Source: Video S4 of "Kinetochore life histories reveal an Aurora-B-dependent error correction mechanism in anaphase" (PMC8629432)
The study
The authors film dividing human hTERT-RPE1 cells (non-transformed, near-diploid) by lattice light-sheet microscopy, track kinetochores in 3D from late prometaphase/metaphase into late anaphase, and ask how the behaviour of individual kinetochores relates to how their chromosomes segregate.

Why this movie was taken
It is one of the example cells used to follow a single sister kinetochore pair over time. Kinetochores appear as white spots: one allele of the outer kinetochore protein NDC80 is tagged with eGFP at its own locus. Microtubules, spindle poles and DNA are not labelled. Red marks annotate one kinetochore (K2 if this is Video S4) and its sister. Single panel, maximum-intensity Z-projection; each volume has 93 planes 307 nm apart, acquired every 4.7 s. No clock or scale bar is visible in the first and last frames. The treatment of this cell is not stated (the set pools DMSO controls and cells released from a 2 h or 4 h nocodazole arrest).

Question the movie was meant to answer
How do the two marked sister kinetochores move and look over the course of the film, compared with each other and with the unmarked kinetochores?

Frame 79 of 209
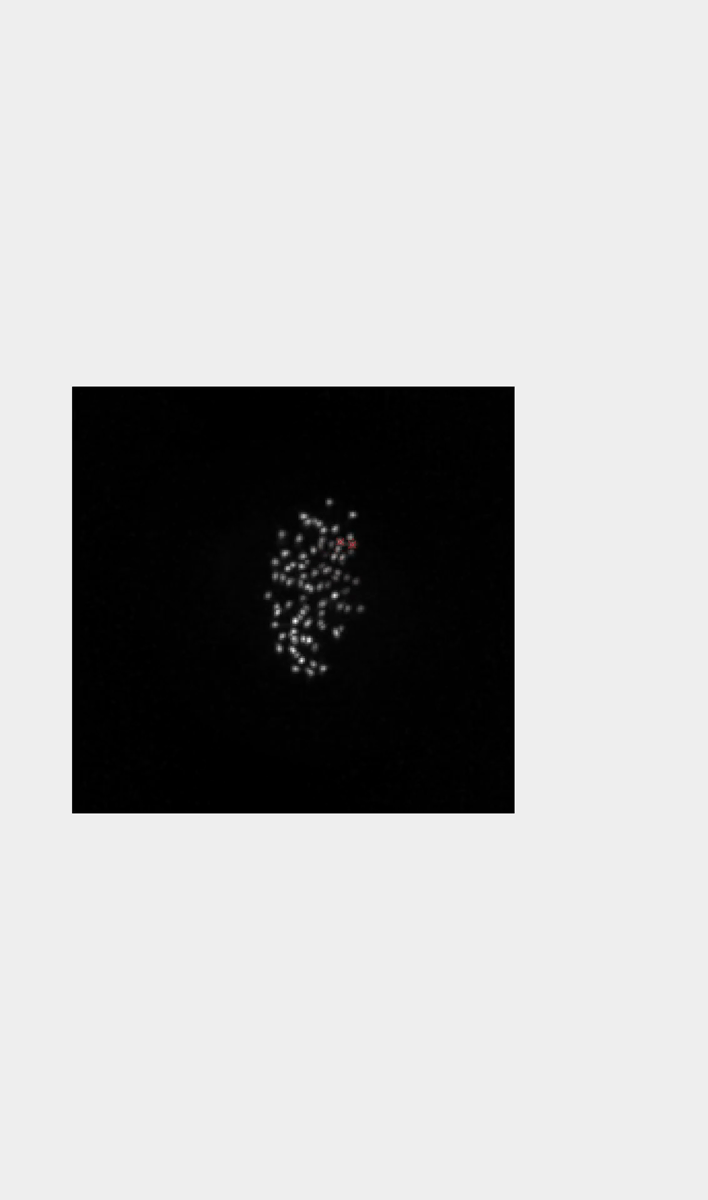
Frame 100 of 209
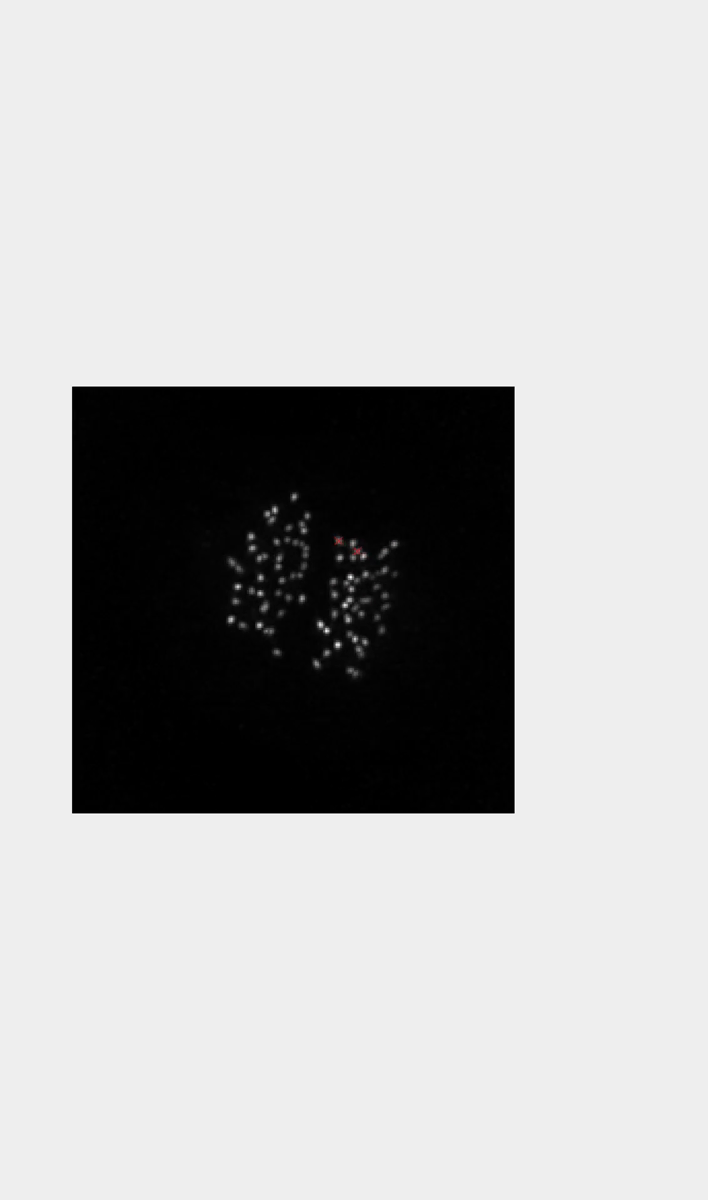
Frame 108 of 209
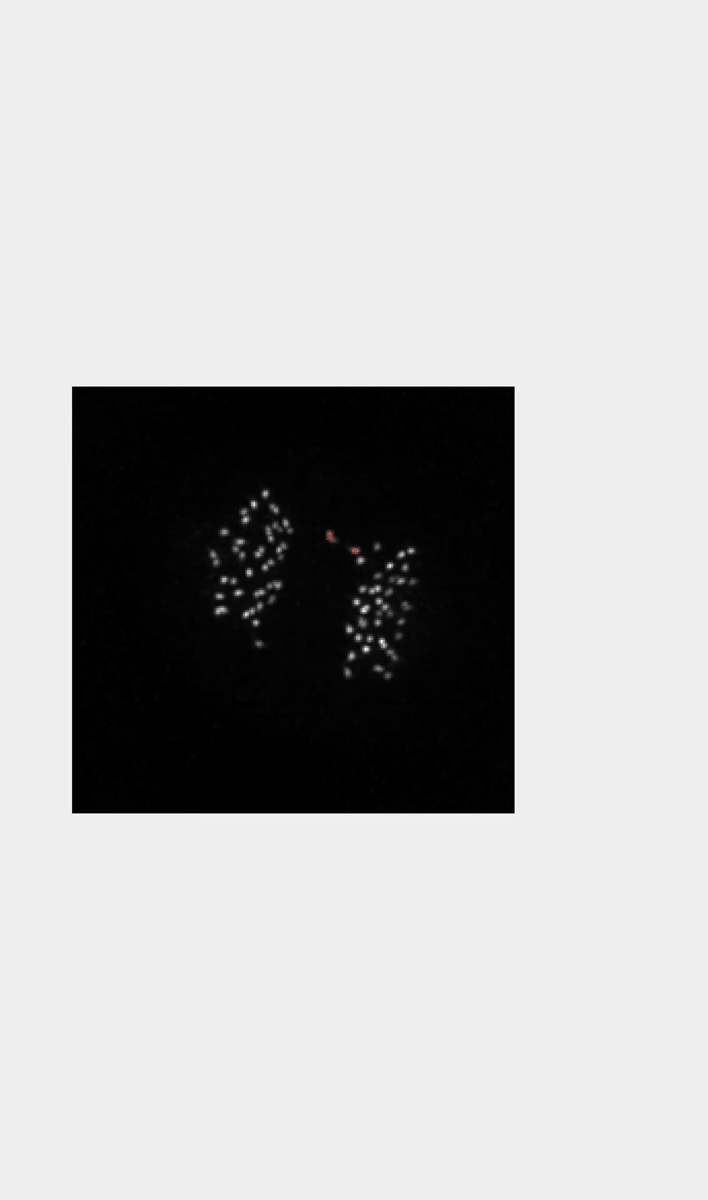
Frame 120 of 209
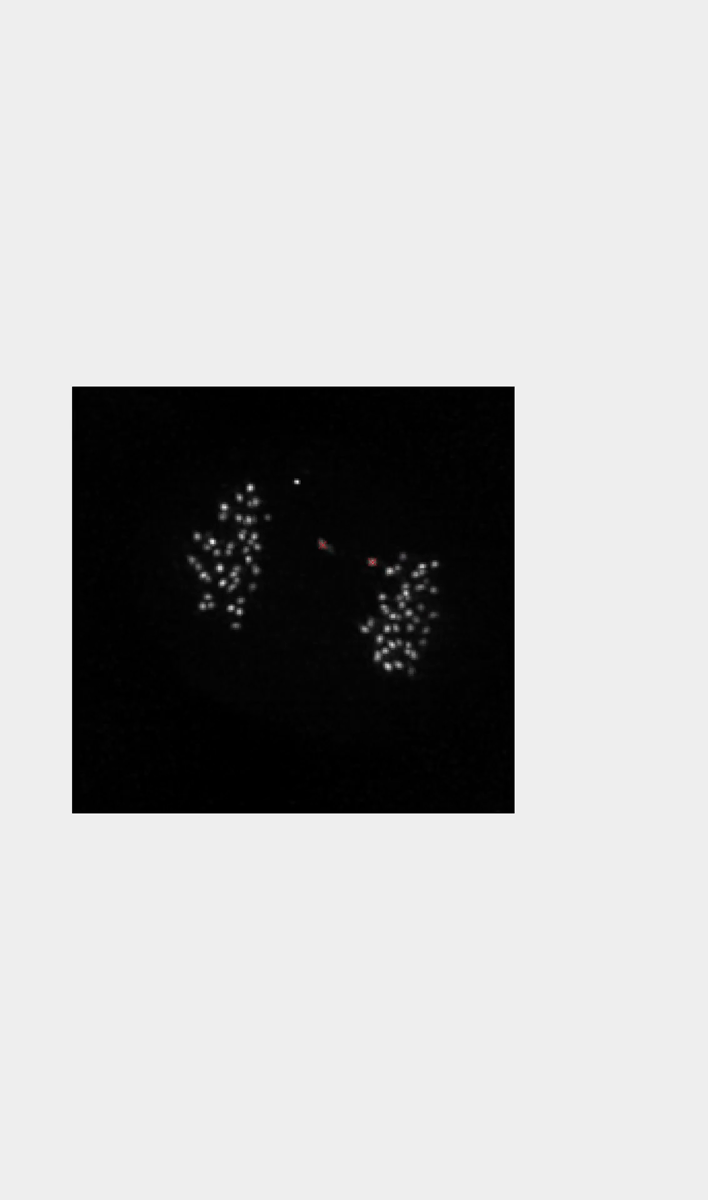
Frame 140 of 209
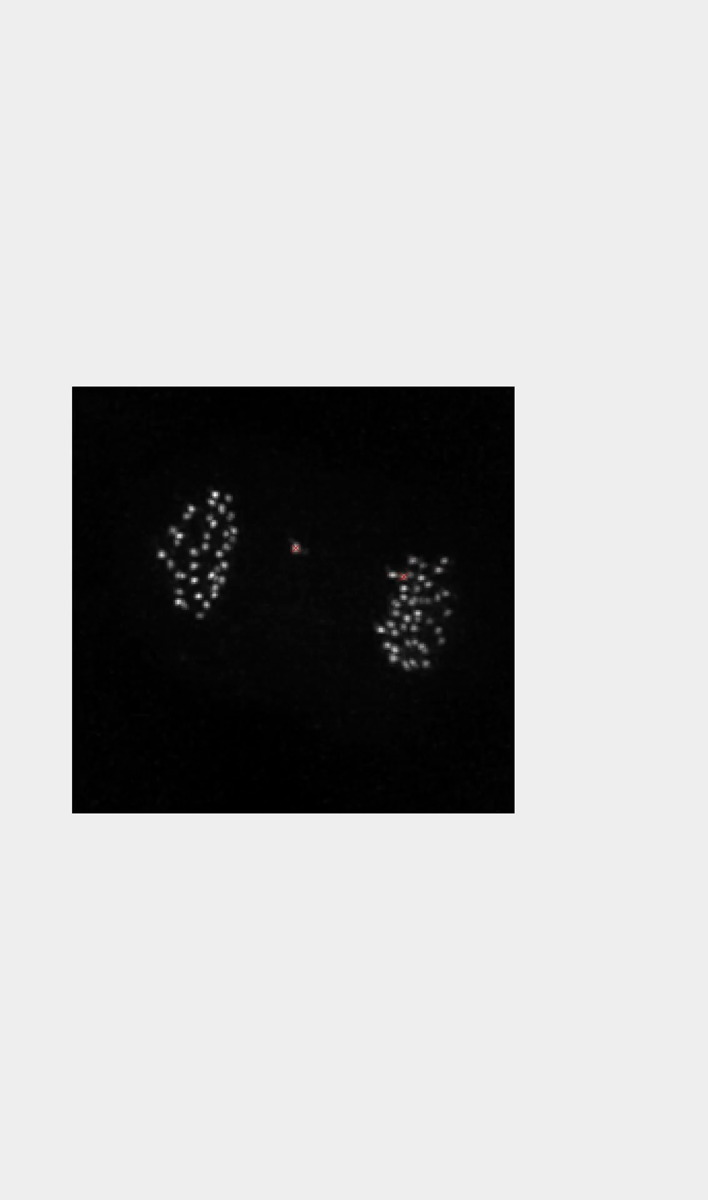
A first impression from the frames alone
The whole pair stalls as a unit at nearly fixed spacing while all other kinetochores leave. Between frames 96 and 102 both marked sisters hardly move and their spacing stays nearly constant, although a clear gap opens between the two sets. The partner then remains almost stationary until about frame 113, while the other sister creeps slowly toward its own set. A merotelic attachment on one sister should not by itself hold back the other once cohesin is cut. Residual cohesion or catenation, an attachment error on both sisters, or weak poleward pull on both could explain the joint stall. A pair-level delay that resolves one sister at a time is more unusual than a single laggard. Basis: the motion is seen in projection; the causes are inference.

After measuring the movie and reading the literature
Both sister chromosomes stall, then leave separately
In one dividing human cell, both copies of one chromosome stay near the middle for over a minute after the others have left, and then one leaves long before the other; the source paper already plots this for both copies.

First, what could not be tested: the cause. Microtubules, DNA and cohesin are unlabelled, and the frequency of joint stalls cannot be counted from three annotated films.

What is seen is one pair in one cell. When anaphase starts, the two sister kinetochores of each chromosome normally leave for opposite poles with the rest. Between frames 96 and 102 the sets moved from 31.8 to 51.2 px apart while the partner shifted by 0.4 px along that axis and K2 by 2.8 px. From frame 103 to 113 none of 22 linked unmarked kinetochores in the partner's set, and none of 20 in K2's, was slower. In frames 102-108 the counts were 1 of 21 and 3 of 24, so "all others leave" is strict only for the later window, and about a third of the spots could not be linked. "Fixed spacing" is too strong: the sisters were 1.5 times their metaphase spacing at frame 96 and 2.7 times at frame 113.

The partner then left abruptly (best break, frame 111) and faster than its set. K2 stopped its slow poleward drift at about the same time (break, frame 109). If a tether alone had held the pair, its loss should have freed both; K2 slowed instead. That favours separate attachment errors. The near-coincidence of the two breaks points the other way, to some coupling, and a K2 held by its own microtubules could hide a recoil. K2's tail faces its sister, but it grew after the sister had gone, so it says nothing about the partner. The partner itself is not visibly stretched. I give attachment errors on both about 50% and a residual link about 32%.

The mark could have been swapped at frames 91-96, where a dim spot emerges from under it. The authors' track shows the same plateau and release, but it may share a linking error with the mark.

Elsewhere, Video S3 shows a brief, milder joint lag, and Video S2 does not: 20-24 of 26-33 kinetochores trailed the sister of its laggard. A laggard does not always hold its sister back.

The paper already shows this. Fig 4G plots both k1 and k2, with laziness near 5.6 and 6.7; the text names both. Fig 3E relates laziness to late onset of the pair. Fig S6 shows one merotelic kinetochore in another, fixed cell. The passages read do not ask why both sisters stall. Seven searches found no closer case. The finding is real, but already in print; only its cause is open.

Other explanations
1. Residual cohesion or catenation, with or without merotely on K2: about 32%. For: joint stall, spacing only 1.5x metaphase at frame 96, K2's tail pointing at its sister, near-simultaneous change of both sisters. Against: spacing grows steadily; when the partner leaves, K2 slows instead of recoiling. A K2 held by its own attachments could hide a recoil, so this does not exclude a link. No DNA label.

2. Weak poleward pull on both, no wrong attachment: about 8%. For: slow motion. Against: the partner later outruns its set and K2 is stretched.

3. Mark swap or motion hidden in depth: about 7%. For: the partner mark is ambiguous at frames 91-96, and the paper's track could carry the same linking error as the mark, because both come from the same tracking. Against: the mark sits on an isolated real spot from about frame 103; the paper's track along the spindle axis has the same plateau. A swap at 91-96 would still leave two stalled kinetochores, but they might not be sisters.

4. Ordinary spread in anaphase timing: about 3%. The paper gives 16 +/- 6 s for pair asynchrony; this pair is late by roughly 110 s.

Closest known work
Nearest, opened: PMC8629432, the source. Same cell, same pair, both trajectories plotted. What is left as new: only the question of why the sister also stalls, and the near-simultaneous change of both sisters at frames 109-111, seen once.

Also opened:
- PMC8668953: commentary; nothing further on pairs in the passages read.
- PMC5966435: RPE1 cells, merotely with low occupancy; about 1-2% of laggards after monopolar arrest ascribed to non-disjoined chromosomes; no paired-sister tracks in passages read.
- PMC1820851: cohesin loss in HeLa, asynchronous anaphase with some sisters still paired; perturbed cells.

Abstract only:
- PMC2938479: budding yeast, residual cohesion delays full separation.
- PMC6680117: correction after metaphase in mouse eggs.
- PMC4686863, PMC3338505: PICH/BLM/topoisomerase II disjunction.

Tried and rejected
- Tracking swap: suspected at frames 91-96, mostly but not fully rejected.
- Drift: rejected, positions are relative to the midpoint of the sets.
- Coloured trails near the marks at frames 90-96: treated as display or compression colour, possibly dragon-tail tracks (inference).
- Partner lag in frames 96-102 as an outlier in position: not supported, within 1.4 SD; in speed it was the slowest of 23 linked.
- Early-frame SD values for Videos S2 and S3 in a check (before about frames 64 and 96) are not valid, because the sets had not separated and the clustering split the plate; replaced by the ranks in a check.
- Stretch of the partner before frame 103: unusable, neighbours within 4-6 px. Its apparent outward tail at frames 105-111 is likely a neighbour.
- 'K2 recoil' test: run, none seen; K2 moves the other way in frames 113-118 (+0.32 +/- 0.13).
- Video S3 late frames look frozen (identical marks); frames after 114 not used.

